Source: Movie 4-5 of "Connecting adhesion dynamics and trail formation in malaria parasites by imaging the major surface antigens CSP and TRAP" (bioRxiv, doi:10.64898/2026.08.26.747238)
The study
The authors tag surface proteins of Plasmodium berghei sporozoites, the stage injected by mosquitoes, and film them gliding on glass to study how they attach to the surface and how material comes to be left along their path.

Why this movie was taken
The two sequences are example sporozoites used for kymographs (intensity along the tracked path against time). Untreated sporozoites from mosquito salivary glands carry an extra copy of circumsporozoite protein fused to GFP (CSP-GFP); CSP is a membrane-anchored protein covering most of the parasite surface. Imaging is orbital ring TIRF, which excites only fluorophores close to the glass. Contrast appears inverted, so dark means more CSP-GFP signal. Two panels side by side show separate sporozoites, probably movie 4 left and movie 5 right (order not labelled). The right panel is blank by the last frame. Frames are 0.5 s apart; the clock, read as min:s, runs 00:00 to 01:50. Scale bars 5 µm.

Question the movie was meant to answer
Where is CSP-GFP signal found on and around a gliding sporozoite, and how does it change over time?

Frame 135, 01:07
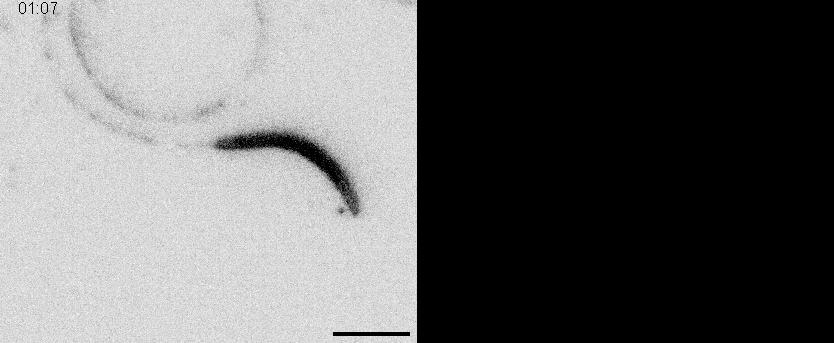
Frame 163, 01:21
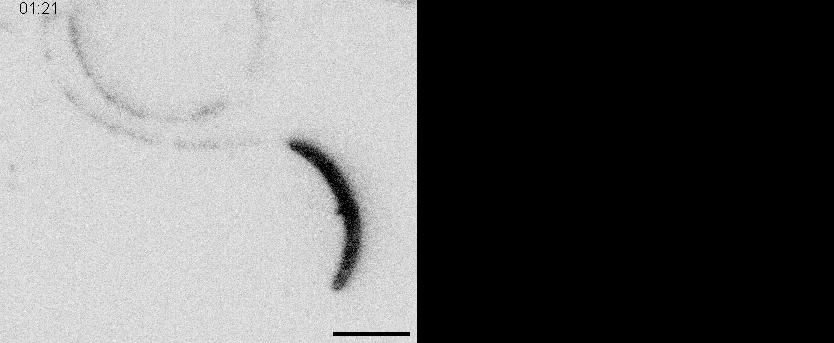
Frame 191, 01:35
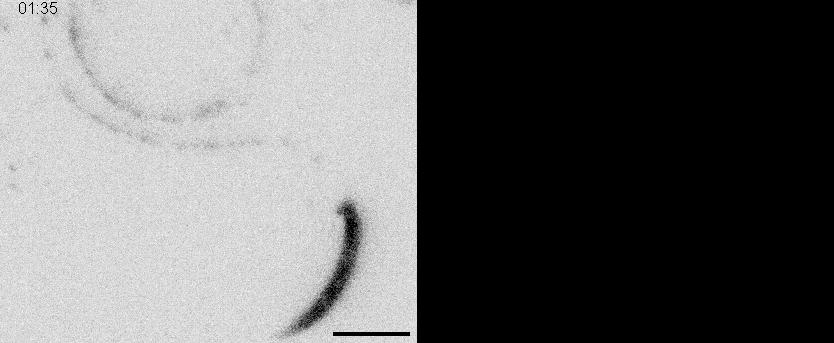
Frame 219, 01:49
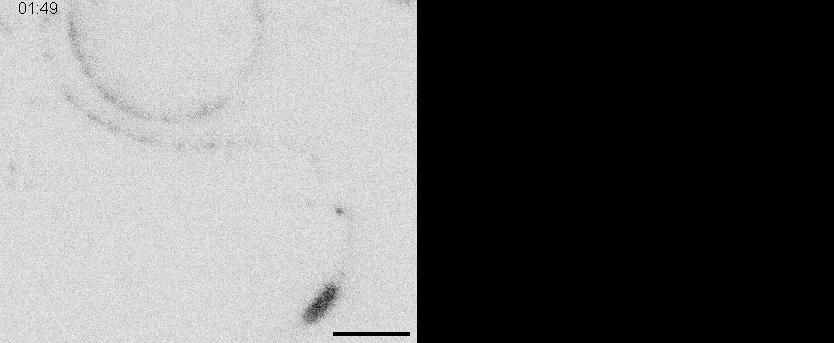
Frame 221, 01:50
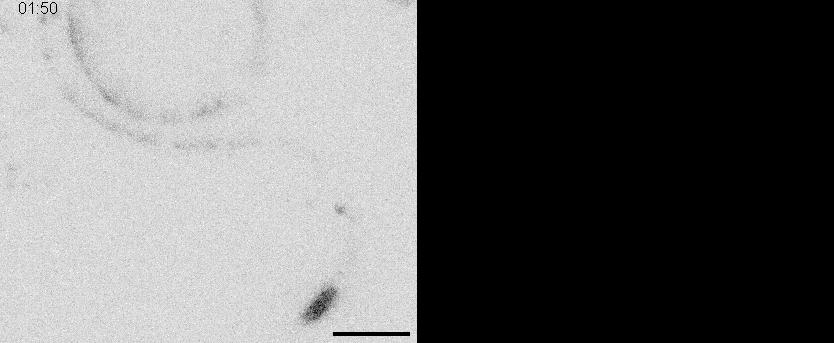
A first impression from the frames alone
The lift-off point stays fixed on the glass while the body is fed into it. Seen: from about 01:37 to 01:50 the forward limit of the footprint stays at almost one place, while the rear advances more than 5 µm toward it and the footprint shrinks to about 2.5 µm. Simple peeling need not match gliding speed, yet here each segment seems to leave the TIRF zone at the same site. Inference: the front may have started an upward path, perhaps onto an unlabelled object or a cell above the glass, and the body follows, much as it followed the front through the S-bend. A balance of peeling and gliding could also do it. The site is close to the field edge, so an object outside the field is possible.

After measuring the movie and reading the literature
Parasite leaves glass through one fixed spot
In the one malaria parasite filmed coming off the glass front first, the front edge of its glass contact stayed within about 0.6 µm of one place while its tail glided about 5 µm towards it; what holds that edge was not seen.

What could not be tested comes first. This cell has no brightfield, widefield or adhesion marker, so the raised body, the grip and any object ahead are unseen. The event is one in one cell, and none of four other movies opened shows it in the same form.

A malaria sporozoite glides by gripping glass near its front and sliding its body over that grip. In the left panel the parasite leaves the glass front first. The forward edge of its CSP-GFP footprint stays at 33.1 µm along the path (SD 0.05 µm) in frames 195-205 and within about 0.6 µm to frame 221, while the tail advances about 5 µm at 0.39 µm/s. Earlier, front and tail move together (r = 0.93); afterwards the tail runs at 0.34-0.52 µm/s and the front edge at about zero. Image edge, uneven background and drift do not account for it.

The edge is not perfectly fixed. It first reached 34.2 µm, slipped back about 1 µm, held, and gave way by about 0.5 µm in the last 8 s. The remaining footprint also dims. The front had been dimmer than the rear since about frame 155 and carried that dimness forward with it, so it was probably already partly raised before it reached the final site.

The simplest account is ordinary gliding over the last glass-bound grip by a cell whose front is no longer attached (about 50%). The paper supports the parts: TRAP sites stay still on the glass as the body passes, Fig. 1A draws a raised front over a mid-body grip, and Fig. 3A marks partly detached cells. It does not describe this lift-off, and its kymograph of this cell ends at the tail of the last footprint.

The sister movies help less than they seem to. In movie 1 a rear contact keeps a roughly steady forward limit while its tail moves, but the limit varies by 0.8-1.8 µm with threshold, and the cell is crossing another parasite's trail. In movie 14 brightfield shows a front leaving focus and returning, but the cell slows while its front is up, and the fixed TRAP patch becomes a trail deposit.

An object ahead, coincidental peeling and a pivoting curved cell remain possible. RICM work already shows adhesions passing from front to rear and patch gliders working over one small site. What is left as new is one measured lift-off with a pinned forward limit. An uncropped brightfield view, or TRAP and CSP imaged together in several lifting cells, would settle it.

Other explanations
(a) Object or cell climbed beyond the limit, about 20%. For: in movie 1 a partly comparable gap forms where a body crosses another parasite's trail and a moving blob. Against: back-slip after reaching further; early front dimming travels with the cell. No object seen, but there is no brightfield.
(b) Passive peeling that happens to match gliding speed, about 15%. For: slow retreat and footprint dimming in the last seconds; n=1. Against: limit SD 0.05 µm for 5 s.
(c) Shape: a stiff curved cell pivoting with the front raised, about 12%. Something must still hold the contact, so it overlaps with the favoured reading. Untested.
(d) Edge, illumination, drift or display artefact, about 3% (37 against).

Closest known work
Nearest opened: PMC12583564 (EMBO J 2025; passages read). RICM shows adhesions forming at the anterior, passing to the posterior and disassembling, and patch gliders moving back and forth over one small site. Same: body moving over a local contact. Different: no front-first lift and no tracking of contact edges. Left as new: one measured lift-off in which the forward contact limit is pinned while the rear advances.
PMC12884444 (passages read): traction weakest at the front, strongest at the rear; fits a weakly held front.
PMC8033522 (passages read): counts gliders that stop or detach; no contact geometry.
PMC3406075 (abstract opening only): adhesions must be released for forward motion.
Not opened: Münter 2009, the T. gondii single-adhesion study and the earlier sporozoite TIRF attachment study, all cited by the papers above.

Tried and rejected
Fixed-threshold artefact: three thresholds and a 50%-of-plateau measure agree. Movie 1 as a clean repeat: downgraded, because its limit varies with threshold and is confounded by a trail and a blob. Movie 14 as proof of continued gliding with the front up: downgraded, because the tip nearly stops in frames 80-84 and the patch becomes a deposit; the thin tail was not reliably traced in brightfield. Faint signal from the raised body: only a diffuse halo. Height from the taper: not attempted, penetration depth unknown. Searches found no pinned forward limit; open PMC titles and abstracts only.

